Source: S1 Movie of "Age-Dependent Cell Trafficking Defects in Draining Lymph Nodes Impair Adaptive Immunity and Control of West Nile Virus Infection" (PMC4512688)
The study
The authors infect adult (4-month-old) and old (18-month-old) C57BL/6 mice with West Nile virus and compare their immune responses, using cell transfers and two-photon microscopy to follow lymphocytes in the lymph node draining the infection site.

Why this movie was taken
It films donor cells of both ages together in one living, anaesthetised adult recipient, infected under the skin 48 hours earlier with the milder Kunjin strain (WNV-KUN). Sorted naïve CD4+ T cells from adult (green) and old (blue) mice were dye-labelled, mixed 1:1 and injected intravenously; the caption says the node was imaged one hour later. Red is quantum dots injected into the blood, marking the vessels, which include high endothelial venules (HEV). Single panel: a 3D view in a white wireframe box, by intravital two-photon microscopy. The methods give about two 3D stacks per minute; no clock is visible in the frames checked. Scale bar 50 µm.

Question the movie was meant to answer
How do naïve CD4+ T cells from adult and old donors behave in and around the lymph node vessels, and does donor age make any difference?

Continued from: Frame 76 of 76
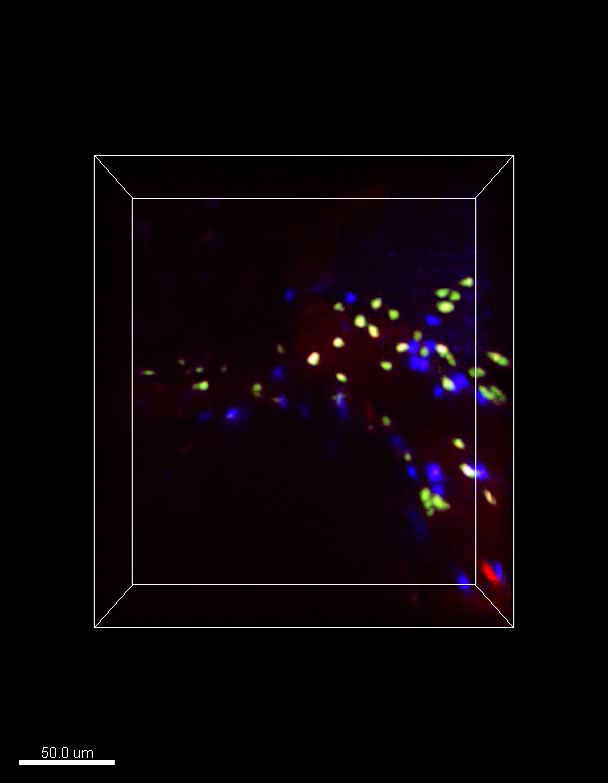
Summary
The HEV acts as a gate where naïve CD4+ T cells leave the blood. Elsewhere, L-selectin rolling, CCR7 signalling and LFA-1 adhesion are known to arrest T cells, which then crawl and cross the wall. This movie shows mainly attachment and crawling. At the start, about an hour after transfer, adult and old cells already lie intermingled on the vessel. Probable landings appear by about 3–5 minutes for both ages, with later ones near 37 minutes (adult) and 43 minutes (old); some old cells vanish abruptly, probably released. Throughout about 48 minutes, cells alternate between stalling and crawling at up to roughly 4–5 µm/min, often in opposing directions, which favours self-driven movement over flow. In other HEV, T cells crawl at about 5 µm/min in the narrow space between endothelium and its stromal sheath (PMC9715433), so some cells here may already be just outside the endothelium. Groups repeatedly form and break up. Most cells stay near the vessel, but late on a few adult cells reach 10–20 µm beyond the trunk's upper edge. They have probably left the trunk, though the crossing itself is not resolved.

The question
The movie answers this partly. It shows clearly that naïve T cells of both ages attach and crawl on or beside the vessel (frames 1, 22, 41, 62, 76). Probable arrests occur at both ages (frames 9, 62, 72), and some old cells nearly match the fastest adults (frames 52–57, 67), so old age does not abolish either step. Several observations hint at an adult advantage. Adult signals rise from about 30 to 40, while old signals stay near 20–25. The typical cell's net move over four minutes is about 4.5 µm for adults and 2.5–3.5 µm for old cells, although the gap is no longer secure once dim cells are left out. The clearest outward moves at the upper margin are adult (frames 67–76). The caption of the authors' enlarged view of this recording also describes differential movement across the HEV. Dye brightness, overlap, depth, a nearby fine vessel and the single animal leave this unproven; a few old cells lie beside the vessel from the start. Depth-resolved tracks, a labelled wall and more animals are needed.

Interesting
1. T cells crawl both ways within one side branch (frames 16, 28, 36). They may be searching for crossing sites; self-driven movement is fairly certain, its purpose is not. Tracking against a labelled endothelial wall, with flow measured and LFA-1 blocked after arrest, would test this.

2. T cells gather repeatedly at the junction and trunk margins, yet partners change (frames 41, 46, 67, 76). Other HEV have hot spots where T cells cross endothelium and sheath (PMC9715433), and such sites could gather cells here, but chance crowding is plausible; confidence is low. Mapping residence times against stained CCL21 and ICAM-1, compared with randomised tracks, would help.

3. A compact object bright in the quantum-dot channel stays beside the lower trunk and stretches to about twice its early length, from roughly 8 to 15 µm (frames 11, 41, 71). It may be a phagocyte that took up dots, or trapped dots; confidence is low. Macrophage labelling would distinguish these. The vessel's quantum-dot signal meanwhile falls by more than half, from clearance, bleaching, or reduced perfusion; a second tracer injection would help separate these.

